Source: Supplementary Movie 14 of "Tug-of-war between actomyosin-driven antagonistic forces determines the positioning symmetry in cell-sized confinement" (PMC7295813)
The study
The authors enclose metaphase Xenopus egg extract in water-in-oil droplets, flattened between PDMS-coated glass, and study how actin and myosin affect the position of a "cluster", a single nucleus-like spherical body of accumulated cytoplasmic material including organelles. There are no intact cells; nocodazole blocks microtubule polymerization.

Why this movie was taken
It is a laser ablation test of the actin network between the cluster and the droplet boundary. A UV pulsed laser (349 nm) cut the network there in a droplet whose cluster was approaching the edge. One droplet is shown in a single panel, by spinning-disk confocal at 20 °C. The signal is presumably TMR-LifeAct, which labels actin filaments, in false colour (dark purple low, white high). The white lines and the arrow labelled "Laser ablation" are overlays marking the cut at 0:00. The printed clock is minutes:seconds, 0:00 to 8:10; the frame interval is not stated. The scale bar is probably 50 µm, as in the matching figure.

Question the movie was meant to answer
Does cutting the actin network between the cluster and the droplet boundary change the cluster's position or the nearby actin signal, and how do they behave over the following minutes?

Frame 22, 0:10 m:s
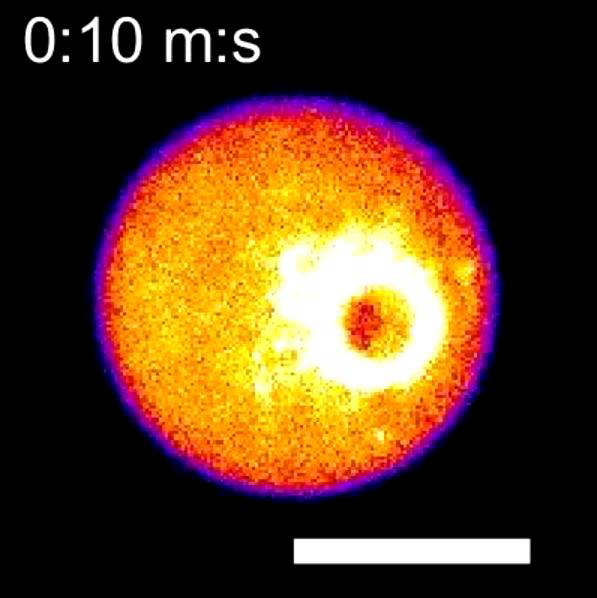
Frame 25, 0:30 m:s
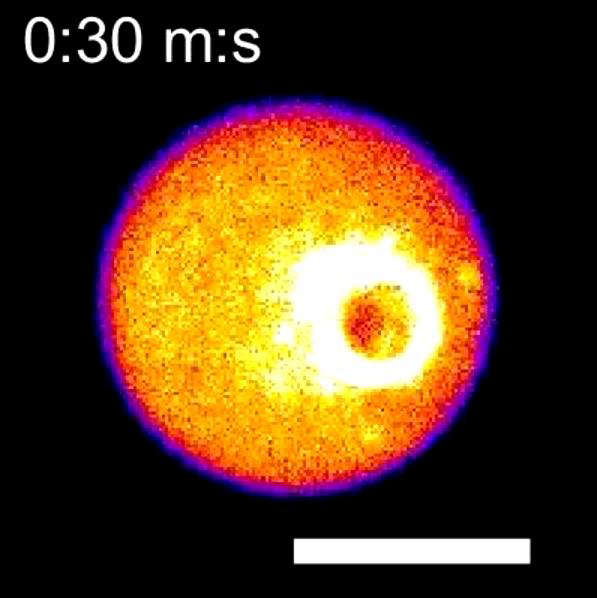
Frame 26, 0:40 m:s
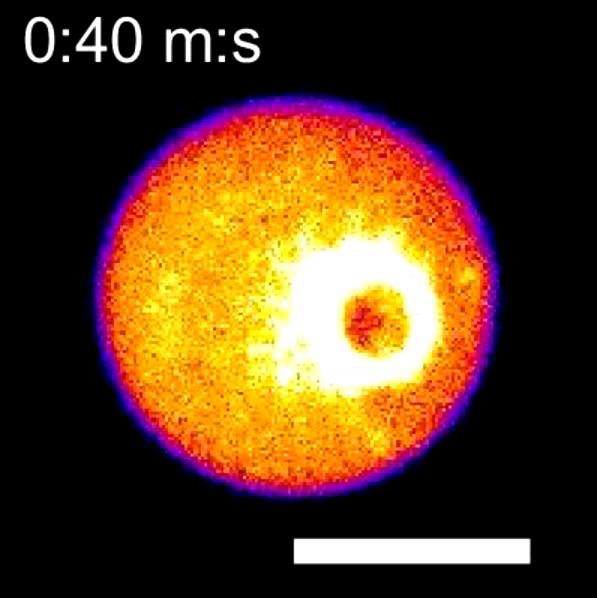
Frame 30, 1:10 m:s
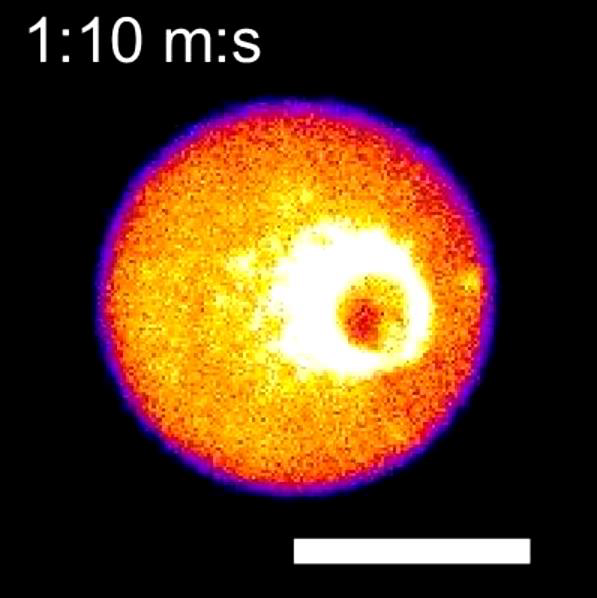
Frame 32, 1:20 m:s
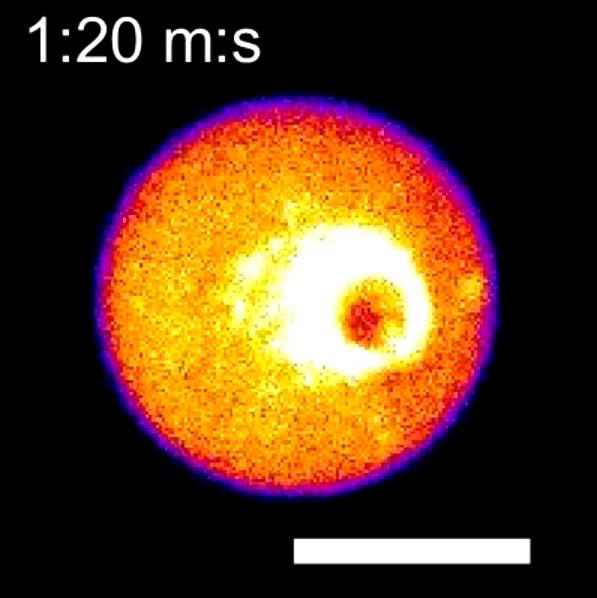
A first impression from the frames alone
After the cut, actin on the two sides of the gap separates slowly: the boundary stump draws onto the edge while the shell rim retreats inward. Seen in frames: at 0:00-0:10 the upper actin patch stands several µm inside the droplet edge. By 1:50-2:40 it sits flush against the edge, about 3-4 µm farther outward by eye if the bar is 50 µm. The shell rim on the other side of the cut withdraws inward over the same minutes, so the gap opens from both ends, although the core barely moves. This corrects the earlier notes, which called the patch stationary. Inference: the peripheral stump of a cut, contractile network may retract toward its anchor over minutes, with no fast elastic jump. If so, the cut did release a mechanical link, and the effect was dominated by active contraction or drag. From about 3:40 the bright spot again stands off the edge as the bridge regrows, so this distance might serve as a rough readout of tension. Alternatives: the inner part of the patch disassembles, or the patch moves in z along the curved side of the droplet.

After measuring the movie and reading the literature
Severed actin draws back from both cut sides
In one droplet, after a laser cut the actin between the central cluster and the droplet wall, one bright actin patch left near the wall crept about 3 µm outward while the cluster's actin shell drew back by about 3-8 µm, over two to three minutes and before a new actin bridge formed; whether the cut caused this is untested.

What cannot be claimed comes first. This is one droplet with no image before the cut and no mock cut, and only one of two wall-side patches behaves as described. The second, beyond the lower cut, does not retract steadily. In an uncut droplet, two of seven tracked spots also moved outward, though none of the three near the edge did. So the movement is measured, but its cause is not.

The scene is a droplet of frog egg extract in which a laser cut was placed between an off-centre cluster and the nearby wall. I recovered intensities from the false colour and measured 50 distinct images, 10 s apart. For the first minute the upper actin patch sits about 4.2 µm inside the edge. It then moves outward at about 2 µm/min and is within 1 µm of the edge by 150-170 s. A second tracker, without hand-placed angles and with three backgrounds, gives 1.8-1.9 µm/min. The droplet outline is steady. The patch's inner side, centre and outer side travel together, and it becomes brighter and narrower up to about 120 s with its summed signal roughly kept. That argues for movement and compaction rather than loss of its inner end. Later dimming makes the last micrometre less certain.

Over the same minutes the shell rim at 0-20 degrees moves inward by 2.9-8.0 µm in 12 of 12 angle-threshold pairs. Retreat is found throughout the cut-facing range from -40 to 40 degrees and is near zero at -50 to -70 degrees. The dark core stays nearly still.

The best reading is a cut contractile link whose wall-side remnant shortens toward its anchor while the released shell draws in. Against it are the 30-60 s delay, an initial slide of nearly 4 µm along the edge, the failed second patch, and a shell that shrinks through the whole movie. The patch could also be carried by fluid displaced by the shell. The two other laser movies opened cut ring waves and do not test this. The proposed tension readout is not supported.

The paper reports the cluster moving back and the bridge reassembling. Its Fig. 4c shows the patch reaching the edge, unmarked; I found no mention of it in the passages read. A related droplet study argues that losing the wall anchor reverses the force on the cluster, and severed stress fibres are known to retract. This is a real, small, unreported detail: a new case of a known kind.

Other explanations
1. Passive transport: a detached patch is carried outward by cytosol displaced as the shell contracts. For: same minutes, late start, sideways slide. Against: the lower patch is not carried steadily outward; the upper patch brightens and narrows before reaching the edge. About 27%.
2. Unrelated to the cut: ordinary wandering of boundary actin plus the shell's own shrinkage. For: no pre-cut baseline; thresholded shell area fell from about 816 to 499 µm² over the movie; 2 of 7 uncut spots moved outward. Against: rim retreat is directional; left-side extent grew at 70-110 s while the cut side shrank. About 23%.
3. Loss of actin at the inner end. Against: outer half-maximum moves nearly as fast as the inner and peak brightness rises to 120 s. About 5%; turnover may contribute after 140 s.
4. Movement in z along the curved wall. Against: steady droplet radius, 192.5-194.5 px, and the patch sharpens. Local z motion is not excluded. About 5%.
5. Display or compression artefact: excluded for the motion, which spans more than ten distinct images and two trackers.

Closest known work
Nearest: PMC7295813 (opened), the same experiment: reports inward movement of the cluster and bridge regrowth. New here: outward movement and compaction of one wall-side patch, and the measured direction of shell retreat. PMC7173961 (opened, passages): similar Xenopus extract droplets; an anchored network pulls the aggregate to the wall and detachment reverses the force by Darcy friction; this predicts the inward side; no laser cut appeared in the passages read. PMC4559901 (opened, passages): severed stress fibres in cells retract viscoelastically, with myosin crosslinks adding friction; same principle, different system. PMC13639344 (opened, passages): review of the bridge and wave model; nothing on a cut remnant in what was returned.

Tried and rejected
The lower patch as a second case failed. First automatic tracking locked onto the printed Bridge arrow after 280 s and was discarded. Core position at 0-10 s and NaN rim distances were not used. Rim threshold 150 was discarded as background; low-threshold starts are clipped at 34.1 µm. The Movie 13 control is sparse and partly against the reading, with 2 of 7 outward. Fast recoil cannot be tested: 10 s sampling and no pre-cut image. Patch-to-edge distance as a tension readout is not supported: after 3:30 it changes because new signal fills the bridge.

